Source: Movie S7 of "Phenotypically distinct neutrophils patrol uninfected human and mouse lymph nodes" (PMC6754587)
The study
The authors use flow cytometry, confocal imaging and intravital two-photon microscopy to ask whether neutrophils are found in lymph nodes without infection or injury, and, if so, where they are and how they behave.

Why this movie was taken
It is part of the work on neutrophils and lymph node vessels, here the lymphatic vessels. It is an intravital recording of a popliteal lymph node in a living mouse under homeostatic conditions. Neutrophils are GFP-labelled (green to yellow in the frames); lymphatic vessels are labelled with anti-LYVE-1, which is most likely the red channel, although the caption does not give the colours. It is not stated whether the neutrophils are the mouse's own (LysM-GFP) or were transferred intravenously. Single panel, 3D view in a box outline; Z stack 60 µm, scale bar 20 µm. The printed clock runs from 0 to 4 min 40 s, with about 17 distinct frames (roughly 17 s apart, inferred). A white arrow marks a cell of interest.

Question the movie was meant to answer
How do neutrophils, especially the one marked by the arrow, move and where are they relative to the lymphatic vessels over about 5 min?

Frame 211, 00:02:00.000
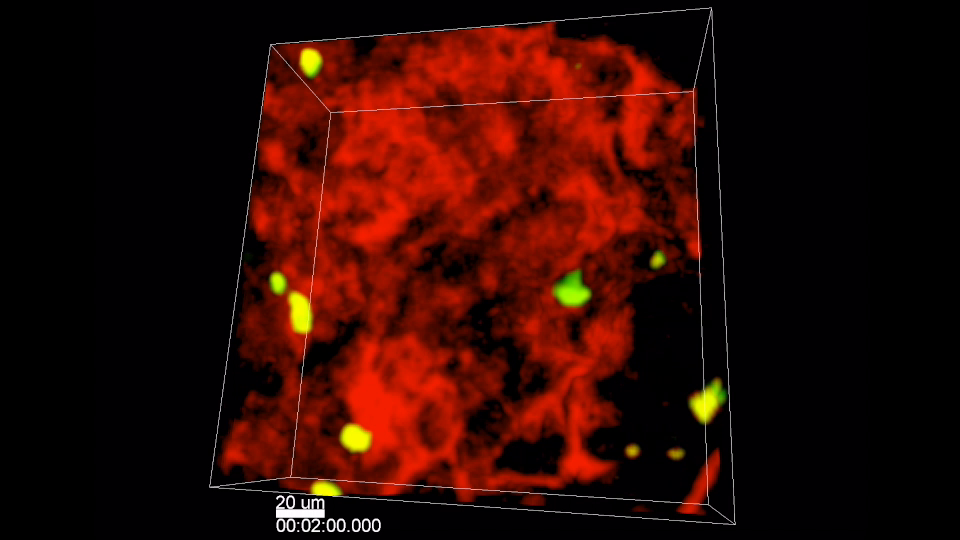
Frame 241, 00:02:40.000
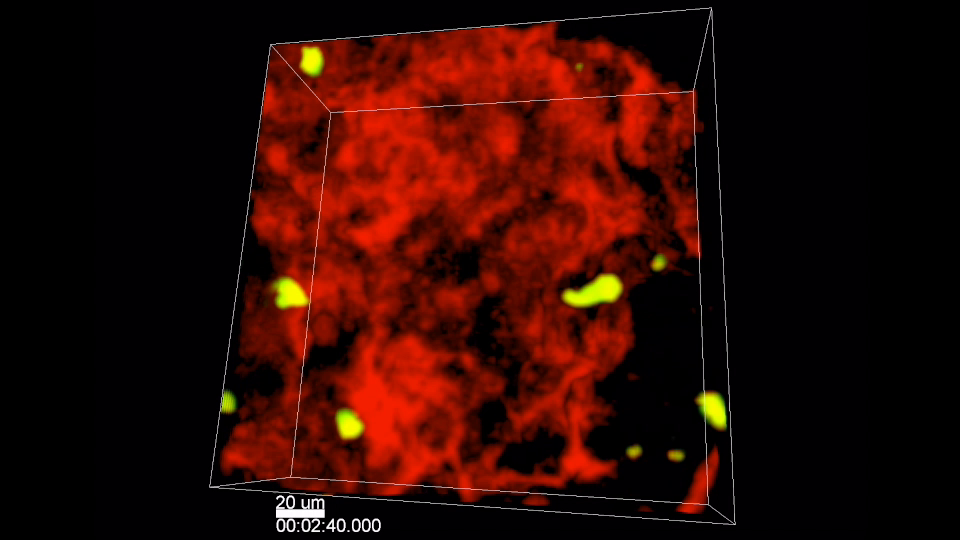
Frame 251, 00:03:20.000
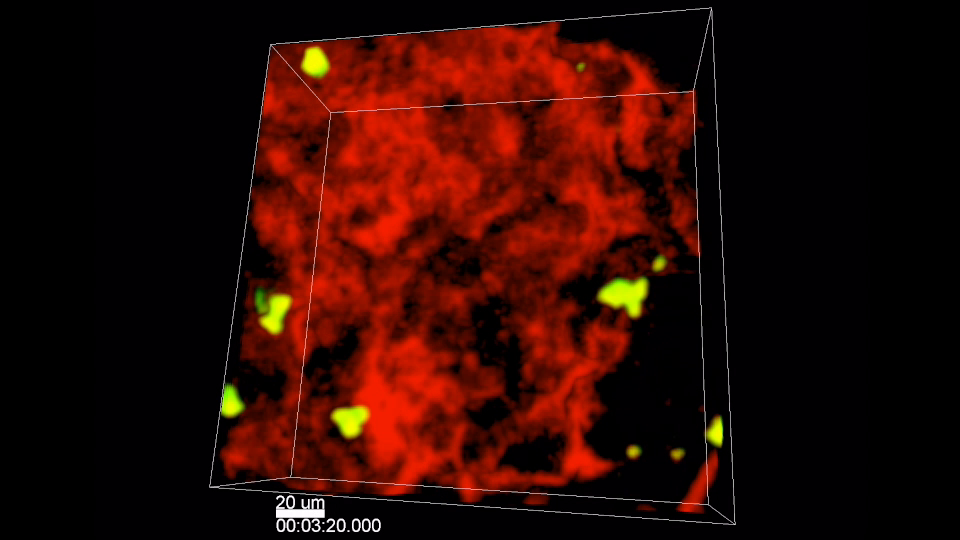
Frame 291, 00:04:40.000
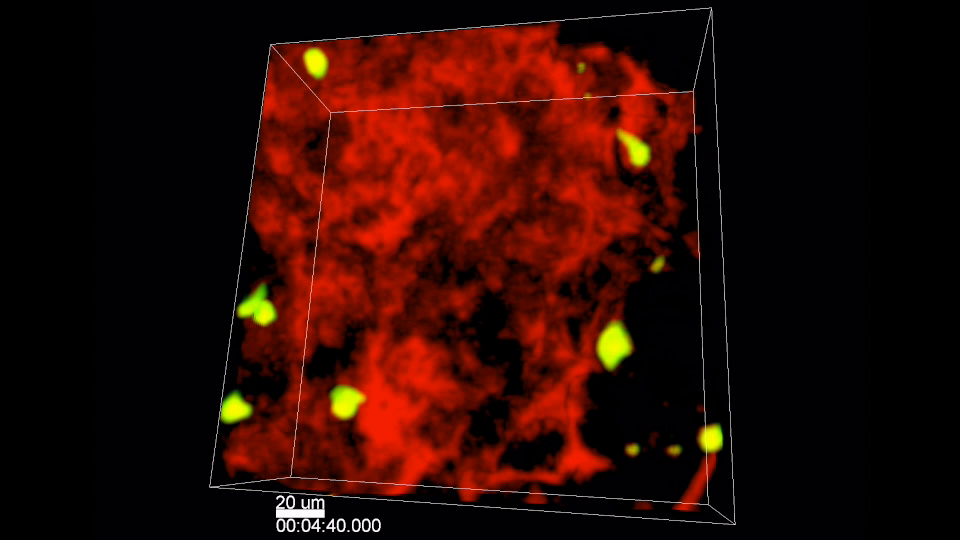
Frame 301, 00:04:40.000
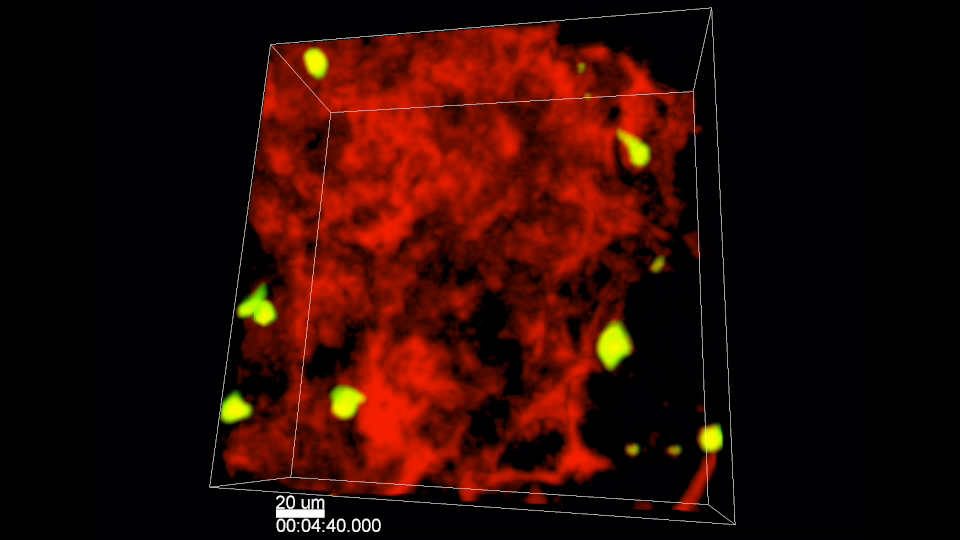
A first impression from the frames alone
A LYVE-1 lobe withdraws as the arrowed neutrophil's fork reaches it, and the neutrophil moves along the vacated border. Seen: a rounded lobe forms the border from 0:00 to 2:40. At 3:20 it is narrower and angular, with one prong of the forked neutrophil pointing at its top. By 4:00 to 4:40 most of it is gone, thin strands remain behind the cell, and the cell lies at or just outside the lobe's former position. The notes mention a small retreat but not this order of events. Inference: the neutrophil may push the tissue aside, local endothelium or a LYVE-1-positive macrophage may retract, or the cell may turn into space already being vacated. Depth drift remains a serious alternative because dim LYVE-1 signal falls elsewhere too.

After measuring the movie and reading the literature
Lymphatic lobe shrinks, but neutrophil not needed
A lobe of lymphatic staining beside a crawling neutrophil does shrink, but it begins shrinking before that cell reaches it, and the neighbouring border, which no cell touches, shrinks at least as much, so the movie gives no reason to think the neutrophil causes it.

The tests that would settle the cause (adjacent z-planes, 3D registration, a bleaching control, a label for the lobe) cannot be run on a rendered movie. What can be asked is whether the lobe's loss follows the neutrophil in time and place. It does not.

The lobe does shrink. At 3:20 the forked neutrophil touches its top, and by 4:40 the cell lies over its place. There are only eight stacks, 40 s apart, so this is one lobe, one cell, one event at coarse timing.

The lobe was not stable beforehand. Its edge moves inward from the first interval: 6.9 px by 2:40 without registration, 17.6 px following the neighbouring bright strand. The amount depends on registration, since the strand itself moves and returns.

The comparison that survives either choice is the border just below, which no cell covers in any stack. To 4:00 it retreats 21.4 or 28.9 px, against 16.6 or 26.6 px for the lobe. Its staining is at 41% by 2:40, when the lobe halves hold 63-65%. The first reader's refutation criterion is met at this one matched border. A faint branch by the right wall also vanishes by 2:00.

Several results cut against a simple drift account. Loss is regional: only 18 of 56 cell-free border tiles (11 of 48 registered) lose over half their red, concentrated on the right side (8 of 13, or 4 of 7), and the bottom border mostly holds. Tiles beside the arrowed cell lose about a fifth more than distant tiles at two intervals, though less clearly on the first grid, and the matched border's loss is as large. A second neutrophil passes near the lobe in the first 40 s, so the early loss there is not strictly neutrophil-free; the border below was at least 33 px from any cell until 4:00.

Seen: gradual right-sided loss, equal without a cell. Untested: why. I infer tissue shifting or tilting in the imaged volume, with dim stain dropping below the display threshold and the cell hiding part of the rest (over half of one lobe box at the end). Bleaching or real slow deformation remain possible.

Fig. 3G shows the same cell, and its insets show the loss without comment; the text claims only entry via lymphatics. Misreading from such motion is well described (PMC7187339). Nothing new is supported.

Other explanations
1. Arrowed neutrophil pushes tissue aside, ~6%. For: border tiles within 20 px of it keep 0.82 and 0.78 of their red in the intervals 2:40-3:20 and 3:20-4:00, against 1.04 and 1.01 for farther tiles (jittered grids). Against: few tiles (5-7 per grid), and the far group includes stable bright strand. The adjacent cell-free border keeps only 0.77 and 0.67.
2. Another neutrophil contributes, ~3%. Some cell is within 7-22 px of the lobe box from 0:00 to 2:00; up to 0:40 this is a second neutrophil to its right. The lobe is thus not neutrophil-free before arrowed contact. The cell-free border is 33-50 px from any cell to 1:20 and 78-92 px at 2:00-3:20, yet loses more.
3. Local endothelium or LYVE-1+ macrophage retracts, ~6%: untestable without labels; it would also have to include the neighbouring border.
4. Photobleaching, ~10%: would favour dim signal, but loss is regional and the bright upper interior changes only 152 to 145 (possibly display-saturated).
5. Occlusion by the cell: present at 4:00-4:40, cannot explain earlier loss.
6. Cell enters space already being vacated: fits the order, cannot be separated from apparent vacating by drift.

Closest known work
Nearest: PMC7187339 (opened, passages), review of multiphoton motion artefacts: minor XY or Z disturbance can misrepresent displacement of small structures. Same problem; not this tissue.
PMC8231499 (opened, passages): two-photon imaging of lymph-delivered neutrophils in LYVE-1-stained popliteal nodes; resting cells crawl in the medulla and do not enter parenchyma. Same cells and tissue, but excised nodes; the passages read report no border retraction.
PMC11294460 (opened, passages): dendritic cells cross lymphatic endothelium at multicellular junctions amenable to opening by force. Similar idea, different cell, tissue and scale.
PMC4479041 (abstract only): neutrophil lymphatic migration from skin.
Left as new: nothing supported.

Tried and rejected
Phase correlation locked onto box lines. Patch tracking failed for the rod and bright patch; the lobe's own patch moved only -3 px by 2:40 while the strand moved +10, so strand registration may overstate lobe retreat, which is why both frames are now given. Two control boxes were empty (topright outer, left edge). Debris and rod values are contaminated by a passing cell. Near/far tiles: the first grid showed 0.89 vs 1.04 and 0.96 vs 1.00, jittered grids 0.82 vs 1.04 and 0.78 vs 1.01, so the result depends on the grid; a positive control (red halved near the cell) was detected at 0.58 and 0.72. My earlier statement of loss along the whole right margin was too wide and is withdrawn.

